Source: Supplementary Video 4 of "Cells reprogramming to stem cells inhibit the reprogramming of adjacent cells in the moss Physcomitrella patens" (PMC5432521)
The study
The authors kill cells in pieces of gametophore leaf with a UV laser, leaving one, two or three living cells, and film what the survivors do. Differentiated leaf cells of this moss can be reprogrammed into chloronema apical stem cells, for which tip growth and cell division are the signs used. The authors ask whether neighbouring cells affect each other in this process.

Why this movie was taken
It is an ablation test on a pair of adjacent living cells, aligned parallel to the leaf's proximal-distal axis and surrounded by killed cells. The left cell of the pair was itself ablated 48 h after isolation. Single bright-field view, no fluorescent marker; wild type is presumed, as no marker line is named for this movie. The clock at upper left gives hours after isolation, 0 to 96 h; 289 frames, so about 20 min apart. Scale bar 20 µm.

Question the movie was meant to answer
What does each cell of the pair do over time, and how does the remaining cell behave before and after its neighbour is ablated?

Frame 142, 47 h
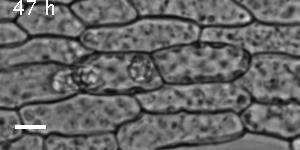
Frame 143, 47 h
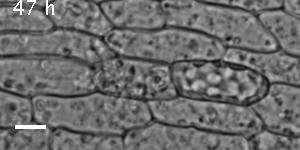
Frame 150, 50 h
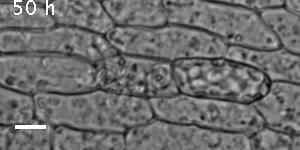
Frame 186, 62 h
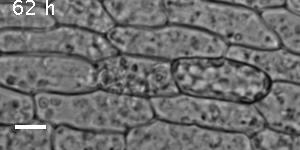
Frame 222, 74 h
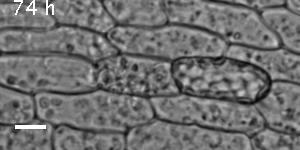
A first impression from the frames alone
Both cells grow out at the end away from the partner, and the right cell does so about 35 h after the partner has died. Seen: the left cell grows out at its free end at 40 to 41 h and the right cell at its opposite free end from 82 to 83 h. Opposite directions in one leaf piece mean the leaf axis alone cannot set the site. When the right cell grew out, all its neighbours were dead, so current contact cannot explain the choice. Inference: it may keep a polarity memory from the period with a living neighbour, or respond to the shape of its ends or the order in which its neighbours were killed.

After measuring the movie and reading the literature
Both moss cells sprout away from their partner
In one pair of moss leaf cells each cell sprouted at its outer end, the second about 35 hours after its partner was killed, but printed examples show the same outward pattern in cells whose shared neighbour was dead from the start, so no memory of a living partner needs to be assumed.

What cannot be tested here comes first. Only one movie shows a cell growing after its partner is killed, and the paper does not say which end grew in its other ablated pairs. The cause of the end choice is therefore untested.

Isolated leaf cells of this moss turn into filament-forming stem cells by first pushing out a tip. The paper shows that one cell of a pair usually does this and holds its partner back. The question here is which end pushes out.

Seen: the left cell breaks through its outer, left end at about 40-41 h and is killed at about 47 h. The right cell pushes out at its own outer, right end from about 82.7 h, some 35 h later, and then forms a cross-wall near that end. The view rotates about 10 degrees at ablation but is not mirrored. Image change at the partner end also creeps up late, but less, and no bulge is visible there.

Two inferences hold for this pair. Opposite directions in one leaf piece rule out one leaf-axis end for both cells, and all visible neighbours of the right cell were dead when it grew. The surroundings were still unequal: the left neighbour was freshly dead, the others dead since time zero.

A memory of the living partner is weakly supported: it rests on one cell with two ends. In three printed pairs separated by a cell killed at isolation, 6 of 6 cells grow outward (Fig 3d; Supp Fig 4c, d), without a living shared neighbour. In all, 13 of 13 readable in-line cells start at the outward end. But 9 are right-hand cells, and 3 of 3 laser-isolated single cells also grow right, so only 4 left-hand cells, chosen by the authors, speak for an outward rule. One cell, in Video 5, later sent out a second tip beside its partner end.

The paper marks both tips of this movie in Fig 3j, reports growth after ablation in 8 of 9 cases, and counts which cell grows but not which end. Searches found no paper on end choice in these cells, within open literature only.

Verdict: a real event already illustrated in the source, with an unremarked regularity of site in a small, selected set. Scoring the end in all nine ablations and in single cells with recorded leaf orientation would settle whether it is more than chance.

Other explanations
1. Chance between two ends: 1 in 2 for the single delayed cell; 1 in 16 for the 4 left-hand cells, before allowing for selection. Not excluded; about 0.2 for the delayed event.
2. Polarity memory set while the partner lived: for, 1 of 1 delayed cell uses the far end. Against, 6 of 6 dead-spacer cells grow outward without a live shared neighbour after isolation. Memory from before isolation is not excluded. About 0.1.
3. Unequal dead surroundings: left neighbour killed at 47 h and full of debris, the others dead since 0 h. Seen, but untested as a cause; about 0.2, overlapping with the best explanation.
4. Fixed leaf-axis default to one end: cannot explain the 4 left-hand cells, but can explain all 9 right-hand cells including the delayed one, given that 3 of 3 laser-isolated single cells shown grow right. Leaf orientation is not marked on the panels.
5. Splice, flip or drift artefact: excluded.

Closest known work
PMC5432521 (opened; source, nearest): same movie, both tips arrowed in Fig 3j, growth after partner ablation in 8 of 9. Left as new: only the unremarked outward-end pattern in 13 chosen cells, untested.
PMC5290140 (opened by keyword): leaf cells facing a cut become stem cells with tip growth; no end-choice rule in the passages returned.
PMC6511839 (opened by keyword): only some cells facing a cut reprogram; cites the pair inhibition; no end choice in the passages returned.
PMC12316476 (opened by keyword): reprogramming of cells facing wounded cells through STEMIN; no end choice in the passages returned.
PMC6322563 and PMC13320805 (abstracts only, not opened): ROP regulators in moss tip growth; laser ablation and meristem regeneration in Marchantia.

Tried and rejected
Mirroring at the 142/143 splice (rejected). A second outgrowth at the right cell's partner end, suggested by the late box rise and darkening at its upper left corner: no bulge on zoom, and a dark nub there is already present at frame 143. Internal brightness or motion bias foretelling the end: none found, but no positive control. Video 1 not opened (limit); Fig 1a used instead, where a knife-isolated cell protrudes obliquely at one end. Supp Fig 4a, b triplets were too small to count. Searches on end choice or polarity gave no direct match. One last search, on growth toward a dead neighbour, was refused because calls had run out; literature outside PubMed Central was not reachable.

